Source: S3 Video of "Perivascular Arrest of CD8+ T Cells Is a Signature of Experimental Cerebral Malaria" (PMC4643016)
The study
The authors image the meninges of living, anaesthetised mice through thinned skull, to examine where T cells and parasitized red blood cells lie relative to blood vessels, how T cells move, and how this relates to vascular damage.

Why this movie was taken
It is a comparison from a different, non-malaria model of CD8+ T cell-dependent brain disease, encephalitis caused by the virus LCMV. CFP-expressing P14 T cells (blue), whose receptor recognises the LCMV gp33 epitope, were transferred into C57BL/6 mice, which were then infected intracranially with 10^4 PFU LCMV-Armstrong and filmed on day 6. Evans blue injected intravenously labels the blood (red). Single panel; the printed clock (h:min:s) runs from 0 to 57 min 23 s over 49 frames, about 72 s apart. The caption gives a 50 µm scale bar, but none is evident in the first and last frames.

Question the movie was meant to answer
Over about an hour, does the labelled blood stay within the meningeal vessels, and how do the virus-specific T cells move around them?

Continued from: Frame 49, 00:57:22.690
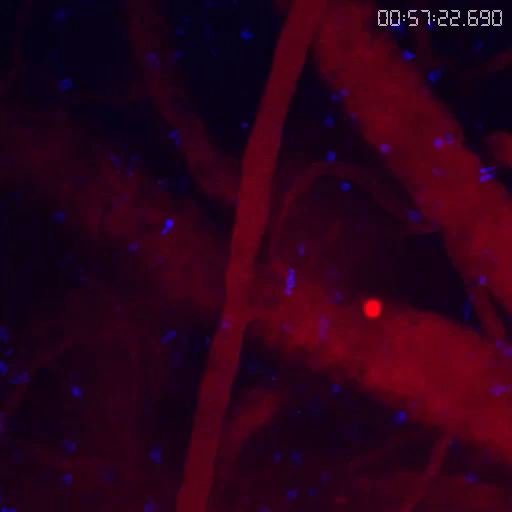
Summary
Six days after intracranial LCMV, P14 CD8+ T cells populate the meninges, where they can search for gp33 on infected cells. Evans blue, bound to plasma albumin, outlines perfused vessels and reveals failure of the endothelial barrier. From 0 to 26 min, dense CFP-expressing cells crawled, polarised, probed and formed brief contacts, often moving up to a body length in 72 seconds, while the central tissue gaps stayed dark. The longest clear hold, beside the upper branch, had dispersed by 21 min. From about 26–31 min, Evans blue began to rise at the base of the central loop, beside the broad lower vessel. It spread outward, accelerated after about 38 min, and by 49–51 min filled the wedge between three large vessels at about 70% of venule brightness, roughly tenfold its early level. It then partly faded, to about 40% by 57 min. T cells kept crossing vessels, following fine branches and parting from brief contacts throughout. By the end, visible T cells were fewer, smaller and dimmer, so late behaviour is less well sampled.

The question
No: the labelled blood does not all stay in the vessels. The large vessels remain filled and sharply bounded, and the upper-left tissue stays dark, but one local region leaks clearly in the second half-hour. The rise is not a simple focus shift, because it moves outward from one place while vessels elsewhere stay sharp until about 51 min. The later fade coincides with blurring, so it does not prove clearance or repair. A weaker haze at lower left is ambiguous. T-cell motility is also clear: cells move by slow crawling, far below the speed of blood, with pauses, turns and crossings of the vessels' width. At least one cell crossed the broad right vessel into tissue, which favours an outer path for it. The projection cannot settle luminal versus perivascular position for most cells, and crowding makes some tracks uncertain.

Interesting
1. The leak opens without a T-cell crowd. About twelve cells lay in the wedge at the start and four to six during the leak. Recruited myelomonocytic cells, which disrupt vessels in fatal viral meningitis (PMC5131904), could be responsible, as could earlier T-cell contacts or laser injury. I am confident in the leak and its outward spread, not its cause. A myeloid reporter, depletion of those cells, and imaging the same field at lower laser power would test it.

2. Bright P14 cells halve by about 30 min, yet counts that include dim cells barely change until then; these fall later, most sharply at the end. Cells that never moved also dim, so bleaching or depth drift explains much of the loss, and emigration is not needed. A second stable T-cell label and drift correction would separate these.

3. T cells cover the narrow, possibly arteriolar vessel less than half as densely as the broad, probably venous ones, even after correcting for area, but they cover the broad vessels only slightly more than tissue. Venous adhesion molecules or perivenous antigen could explain this. Confidence is moderate. Arterial and endothelial labels and VCAM-1 or ICAM-1 blockade would test it.

4. The intensely labelled round body on the lower broad vessel stays fixed throughout. It could be a perivascular macrophage that took up dye, a trapped aggregate or an autofluorescent structure. Imaging before dye injection and a macrophage reporter would distinguish these.

